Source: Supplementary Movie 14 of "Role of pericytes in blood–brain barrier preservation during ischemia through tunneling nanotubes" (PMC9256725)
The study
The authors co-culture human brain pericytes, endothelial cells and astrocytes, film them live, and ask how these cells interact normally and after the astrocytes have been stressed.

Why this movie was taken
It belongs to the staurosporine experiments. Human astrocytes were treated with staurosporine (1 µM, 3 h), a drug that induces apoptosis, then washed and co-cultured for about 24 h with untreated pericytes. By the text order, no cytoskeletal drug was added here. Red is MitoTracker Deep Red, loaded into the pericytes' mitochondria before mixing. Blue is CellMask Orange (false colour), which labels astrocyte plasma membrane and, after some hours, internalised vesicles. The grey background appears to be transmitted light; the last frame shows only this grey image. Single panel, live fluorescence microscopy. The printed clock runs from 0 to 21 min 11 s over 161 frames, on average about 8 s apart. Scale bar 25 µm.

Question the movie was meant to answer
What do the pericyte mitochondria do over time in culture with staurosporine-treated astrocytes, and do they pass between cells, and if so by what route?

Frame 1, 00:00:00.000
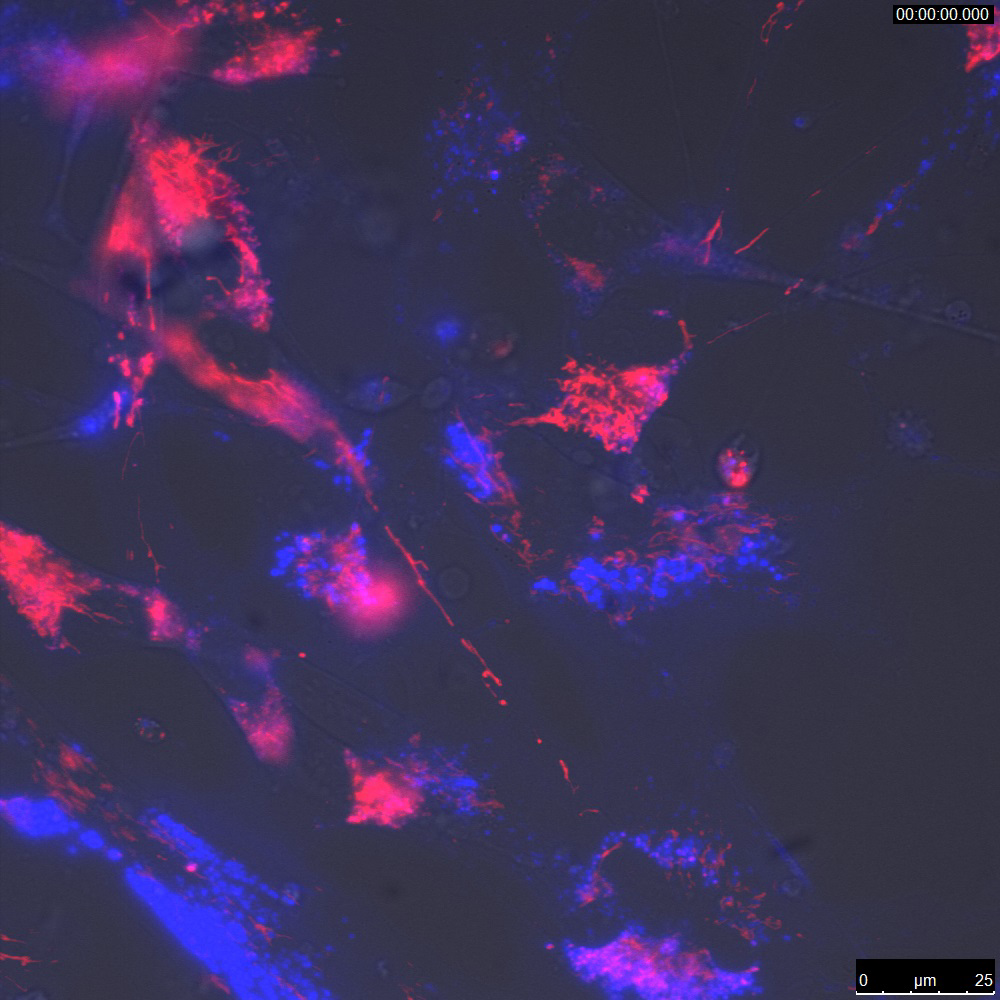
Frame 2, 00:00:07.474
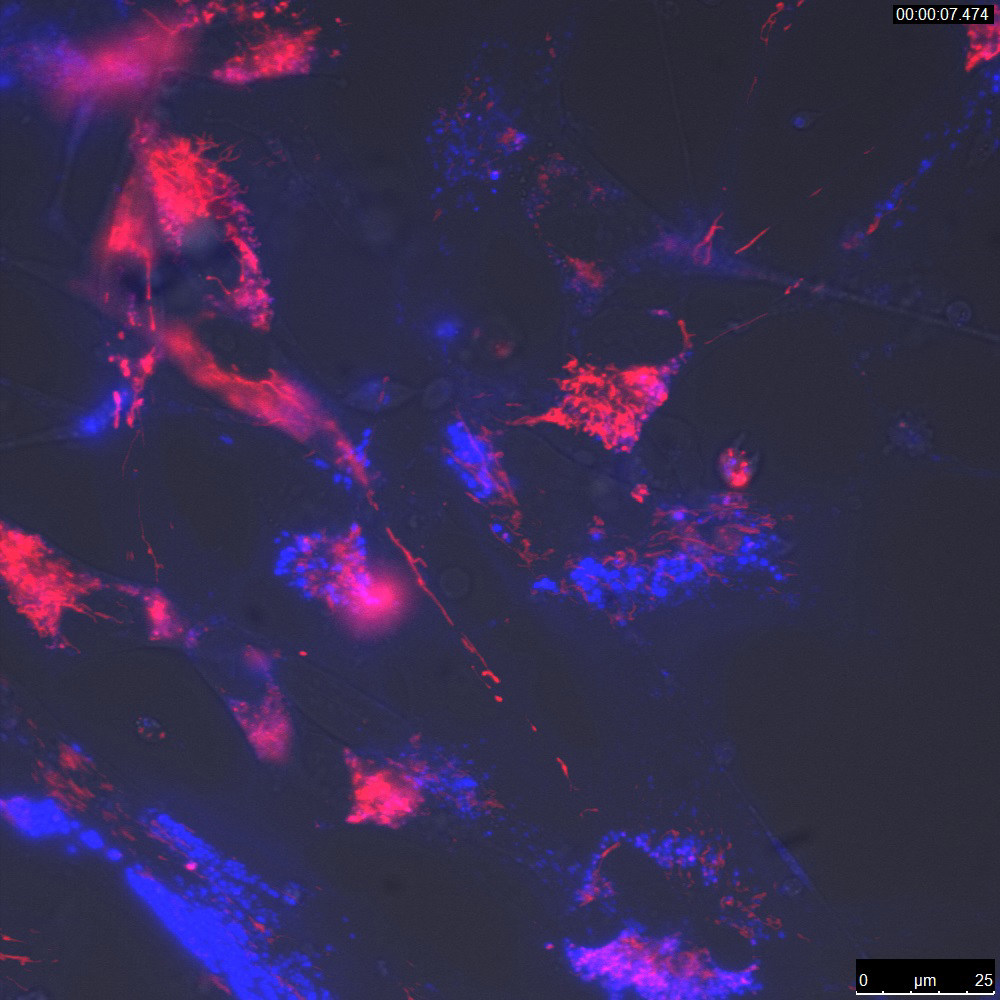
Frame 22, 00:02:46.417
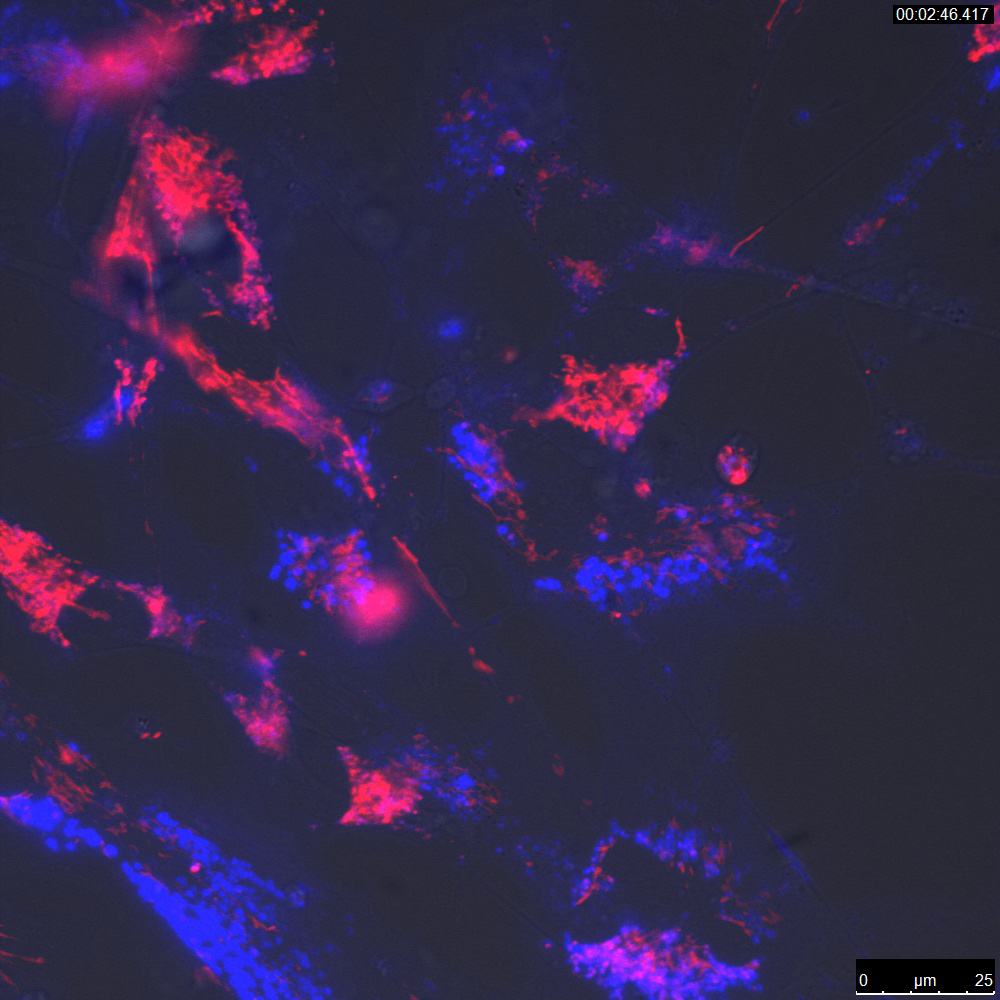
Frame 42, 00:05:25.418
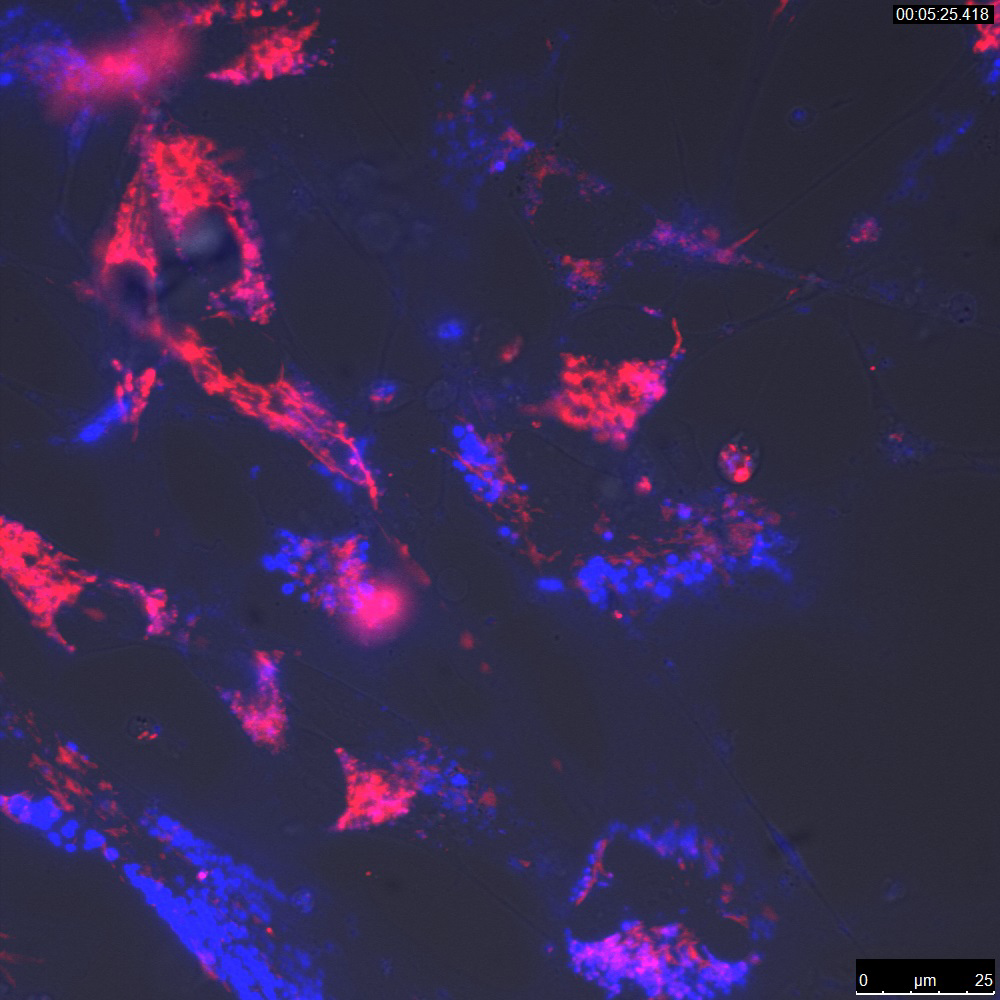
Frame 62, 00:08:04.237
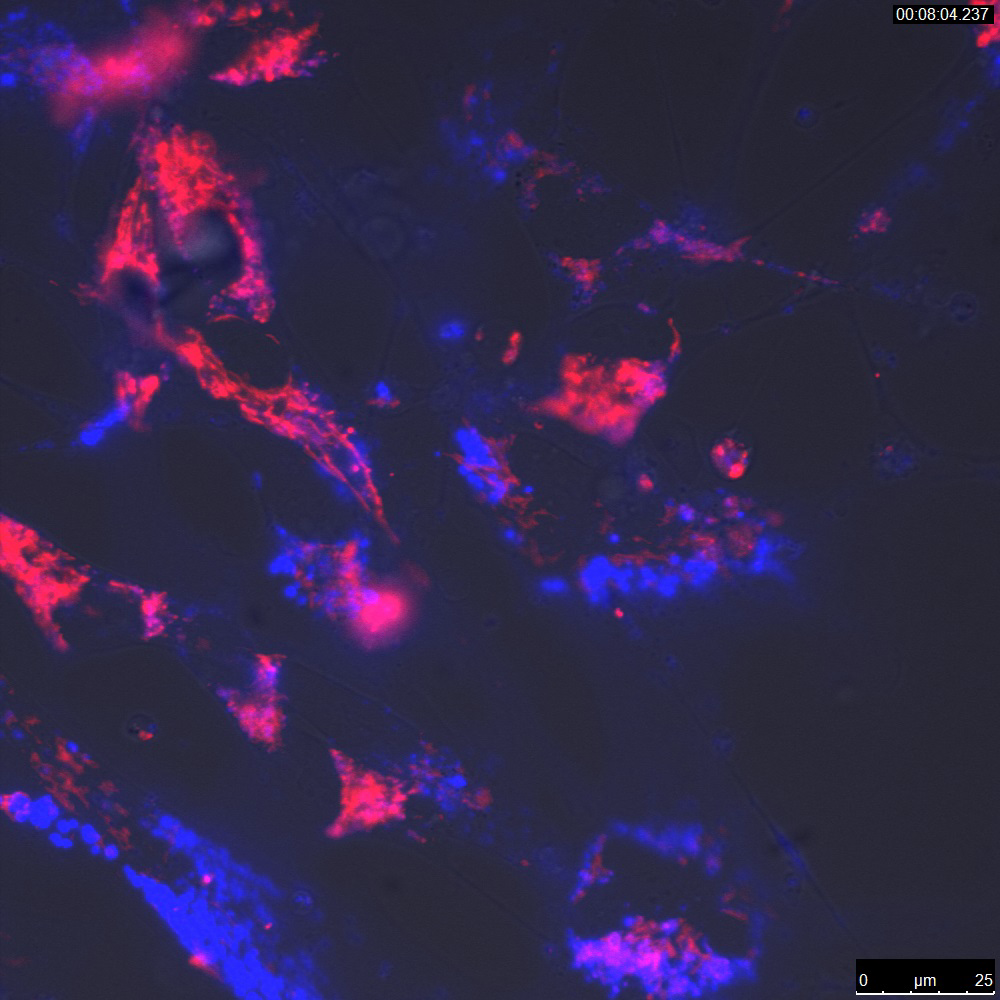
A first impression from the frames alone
Slow focus drift acts as an accidental height scan and separates two classes of mitochondria-bearing process. Seen: the long pericyte's distal file and the vertical strand on the left are sharp at the start and fade as flat astrocyte vesicles blur. The row of small mitochondria in the upper-right process becomes sharper from about frame 60, while rounded bodies also sharpen. Inference: the focal plane probably rises, so the first two processes lie near the substrate and the upper-right process lies higher. Known: classical tunnelling nanotubes hang above the substrate, whereas filopodia and retraction fibres attach to it. The process that attracts attention first may therefore be the poorer nanotube candidate, and the upper-right one the better. This gives a criterion for the transfer route that the notes did not use. The focus direction is inferred, and real height changes of the cells cannot be excluded.

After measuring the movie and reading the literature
Rising focus sorts cell processes by relative height
During one 21-minute film the microscope slowly changes focus, most likely upwards, so two rows of mitochondria in thin cell parts blur out early and one row in an astrocyte process sharpens later; this gives relative height in one field, but does not show that the later-sharpening process is a nanotube.

What cannot be tested comes first: this field has no z-stack, glass marker or stage record, so absolute height, attachment and open ends stay unknown. One check also went against the reading: only 3 of 9 red cell regions come into focus edge first and centre later, so cell shape alone does not fix the focus direction.

The optical observation holds in this one movie. Mitochondria in the long pericyte's file (two of two segments) and in the left strand are sharpest at the first usable frame and lose half their sharpness by frames 14-20. Two clean puncta of three in the upper-right process peak at frames 78 and 85, then fade too. Fine detail falls to a median 0.27 in both dyes, whereas red detail in movies 1 and 16 does not fall. Movie 15 is a crop of this recording, not a repeat.

The direction is probably upward. On the inverted stand used, dense objects should look bright when focus is below them and dark when it is above. The upper-right shaft turns from bright to dark; it is the only one of four shafts to reverse clearly. Among small spots with a readable sign, 141 of 232 bright at the start end dark, against 40 of 222 the other way, though tracking is error-prone. This makes the file and strand lower than the upper-right row, as an inference. Heights form a continuum rather than two classes.

The biological conclusion is weaker. The left strand crosses a flat CellMask-positive sheet about 15 um wide, so it may be mitochondria within a spread cell. The upper-right process widens from an astrocyte body, carries CellMask vesicles, is about 1.3 um wide at most and holds nearly static mitochondria. It is most likely the astrocyte's own process, although its far end leaves the field.

The paper already requires detachment from the substrate and checks it in confocal stacks, including Supplementary Fig. 4 for this condition; guidelines agree. Fig. 7A1 uses this region and names a different, thin branch as TNT. Its three panels sample different planes. Yet the arrowed rod truly advances about 2 um by frame 35. Since it lies in the early planes, the height rule would not favour the authors' own example.

Verdict: real focus drift, probably rising; relative height in one field is usable. The nanotube ranking is unsupported and the criterion is not new.

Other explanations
1. Real height or shape change of cells: would not give a whole-field trend in both dyes plus transmitted light; about 4% as main cause. 2. Bleaching: whole-field red is 11.4 at frame 2, 10.3 at frame 100, then 7.0 at frame 158, so late decline is partly compatible; but upper-right puncta rise mid-movie; about 2% as main cause, likely minor late contribution. 3. Mitochondria moving out of the file: spots broaden and fade in place; about 10% contribution. 4. Row filled by transport: puncta appear and vanish in place; about 5%. 5. Falling focus: against the contrast sign; supported only in that 6 of 9 cells lack the expected edge-to-centre order; about 13%. 6. Raised process is a true nanotube: far end leaves the field, so not excluded; about 10%.

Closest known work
Nearest: PMC9256725 (source; opened): same criterion, tested by confocal stacks; does not mention drift in the passages found. PMC7174938 (opened, passages): guideline naming z-stacks as the only rapid route to show a protrusion hovers, and noting oblique TNTs. PMC5180355 (opened, passages): counts connections off the substrate and under 1 um wide from 0.5 um stacks; adds a width rule the upper-right process may fail. PMC5455910 and PMC5943362 (abstracts only): TNTs hover but can anchor on pillars; focus control as a general problem. Left as new: only that this recording, used for Fig. 7A1, drifts in focus.

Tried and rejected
Left-strand box first peaked at frame 43 because it included a bright cell below; clean box gives 2. Upper-right whole box peaked at frame 2 or 11 because of a filament beneath; puncta used instead. Line-refit of shaft sign ended at +2.37 for the upper-right shaft at frame 151, against the reversal; the straightened images show it had jumped to a bright fringe. The thin branch's transmitted-light sign is weak and not used. Spot tracking also found 131 spots bright at both ends and 112 dark at both ends, so reversal is a majority only for spots bright at the start. Two-class split and general edge-first rule rejected.

